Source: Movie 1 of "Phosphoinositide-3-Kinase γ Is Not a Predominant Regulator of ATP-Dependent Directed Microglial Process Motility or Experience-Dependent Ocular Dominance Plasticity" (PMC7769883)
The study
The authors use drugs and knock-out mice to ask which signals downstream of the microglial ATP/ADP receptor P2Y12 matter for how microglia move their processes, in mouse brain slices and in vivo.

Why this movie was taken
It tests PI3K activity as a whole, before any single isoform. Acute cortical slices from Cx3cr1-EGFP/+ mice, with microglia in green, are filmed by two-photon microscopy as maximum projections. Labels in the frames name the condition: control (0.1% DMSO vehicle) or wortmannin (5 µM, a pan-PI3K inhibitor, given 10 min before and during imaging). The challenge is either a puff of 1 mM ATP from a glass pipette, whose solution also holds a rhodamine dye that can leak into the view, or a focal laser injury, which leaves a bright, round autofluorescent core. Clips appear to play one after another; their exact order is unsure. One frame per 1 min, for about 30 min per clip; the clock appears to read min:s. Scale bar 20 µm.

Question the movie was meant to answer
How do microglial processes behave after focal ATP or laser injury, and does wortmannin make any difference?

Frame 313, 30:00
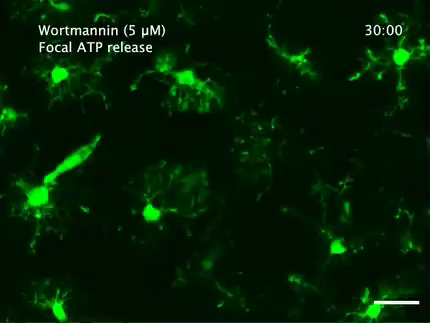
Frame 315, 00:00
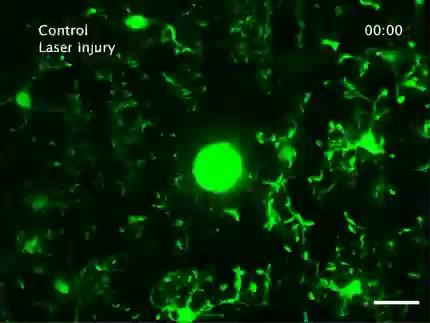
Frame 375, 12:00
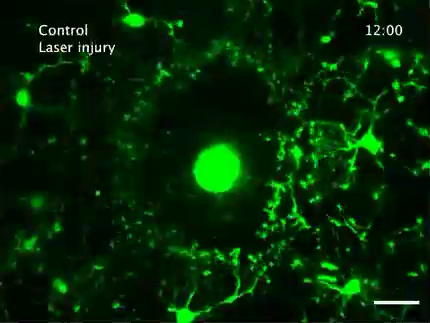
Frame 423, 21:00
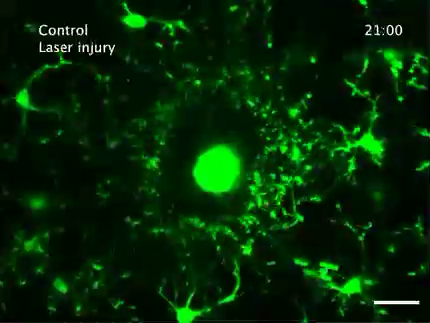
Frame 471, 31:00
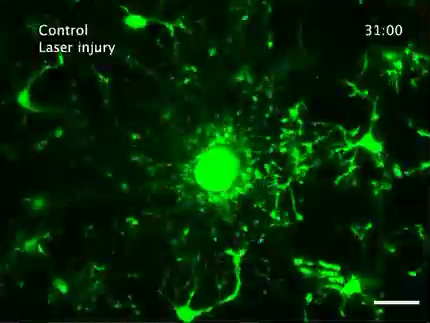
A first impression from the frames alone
A similar fine fan occurs in vehicle but is transient, so wortmannin may stall a normal intermediate stage. Seen: the vehicle cell shows a rounded net of fine parallel processes from about 09:00 to 16:00. It is largely gone by 20:00, while a denser mesh of tips lies nearer the core. The wortmannin cell's fan instead keeps growing to 31:00. Inference: a fan may be the normal searching stage, later resolved into a few winning processes, with PI3K needed for that resolution. This gives a more specific hypothesis than slower motility.

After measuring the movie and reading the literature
One untreated microglial cell forms a brief fan
One untreated microglial cell near a laser wound shows a fan of fine processes that fades as its tips move toward the wound, and one drug-treated cell's fan is still growing at 31 minutes, which may be slowing but cannot be told apart from a blocked step.

First, the limits. Whether PI3K is needed to resolve a fan into a few processes could not be tested: there is one fan cell per condition, one image a minute, and no film of wortmannin beyond 31 min. Strand counts were too coarse, and showed no fall with time even in a fan that reached the wound.

The observation itself holds. In one vehicle cell, fine parallel strands with bright tips face the wound, clearest at about 8-13 min and faint by 18-20 min. Signal in that patch goes 73, 93, then 57, while a patch nearer the wound brightens to 90. A coarser net was present from the start, so the fan is a change of an existing arbor.

Its edge moves inward from about 51 to 42 µm between 4 and 14 min in 3 of 3 sectors, though nearly still at 6-11 min in two of them. It then merges with another arbor. Whether its own tips join the later mesh is untested.

In the one wortmannin fan cell the signal is still rising at 31 min. Edges in and around the fan end further in than they began in 5 of 5 sectors of a check, at 0.15-0.58 µm/min; a sixth, bottom sector was erratic. Two results go against simple slow progress: one sector paused from 15 to 25 min, and another first moved outward. The fastest wortmannin sector also nearly matches the slowest vehicle fan sector (0.64), measured by a different method that favours inward steps. Slowing therefore leans on the other vehicle fronts (0.96-1.45 µm/min) and on the paper's own group data.

A fan was seen in 1 of 3 vehicle laser clips, so I do not call it general. Both PI3Kγ-loss laser clips show one; the knock-out fan is the only one followed to the core, where several strands touch it by 22-31 min. In the vehicle ATP clip many strands remain after convergence.

Fig. 1H and 1J show these cells, and 1K-N plot reduced velocity and convergence. I found no mention of a fan. Fig. 5, the PI3Kγ laser figure, was not opened. Late convergence is also known in P2Y13 knock-outs.

Verdict: observation confirmed in one cell. A fan as an intermediate is partly supported; a PI3K-dependent resolving step is untested, and plain slowing is the likelier reading at about 65%.

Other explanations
1. Stage-specific stall (first reader): PI3K needed to resolve a fan into a few processes. For: the wortmannin fan is unresolved at 31 min, and one sector paused for about 10 min. Against: all five sectors of a check end further in than they began, and signal still rises; the vehicle ATP cell keeps many strands; peak counts show no fall even in the KO fan that reached the core (weak test). About 18%.
2. A different, non-directed filopodial state under wortmannin. For: fine tufts also in the wortmannin ATP clip. Against: the fan lies on the wound side, and a like fan occurs without drug. About 8%.
3. Projection, focus or compression artefact, or another cell's processes. For: maximum projection, overlapping arbor. Against: strands run from the soma and the tips move steadily in part of the film; similar fans in other clips. About 5%.
4. Distance or geometry of the chosen cells alone. Not excluded; about 4% alone, and may add to slowing.

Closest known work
Nearest: PMC7769883 (opened), the same movie: reduced response to laser and ATP, residual motility in the ATP assay; left as new is only the description of a transient fan in one vehicle cell. PMC6916289 (opened): P2Y13 KO processes converge later on ADP or a laser lesion because they start shorter; different gene, no fan in passages read. PMC5783715 (opened): processes converge on laser damage and ATP; P2Y12 needed, THIK-1 not; no fan in passages read. PMC12993954 (opened): Arp2/3 block impairs surveillance but not laser chemotaxis. PMC10204346 (opened): P2Y12-linked filopodia in N9 cells. Davalos 2005, Haynes 2006 and Bernier 2019 known only as cited in the source.

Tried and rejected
First kymograph sector (15-40 deg) partly missed the fan; redone at -2 to 22 deg. Threshold edge finding failed for the vehicle fan (stuck at the window limit), so a ridge follower is quoted; its search window favours inward steps, so vehicle slopes are biased upward and the two conditions were measured by different methods. W-bottom and early C-left fits were erratic. Strand counts uninformative. Bleaching alone does not explain the dimming, since the nearer box brightens.

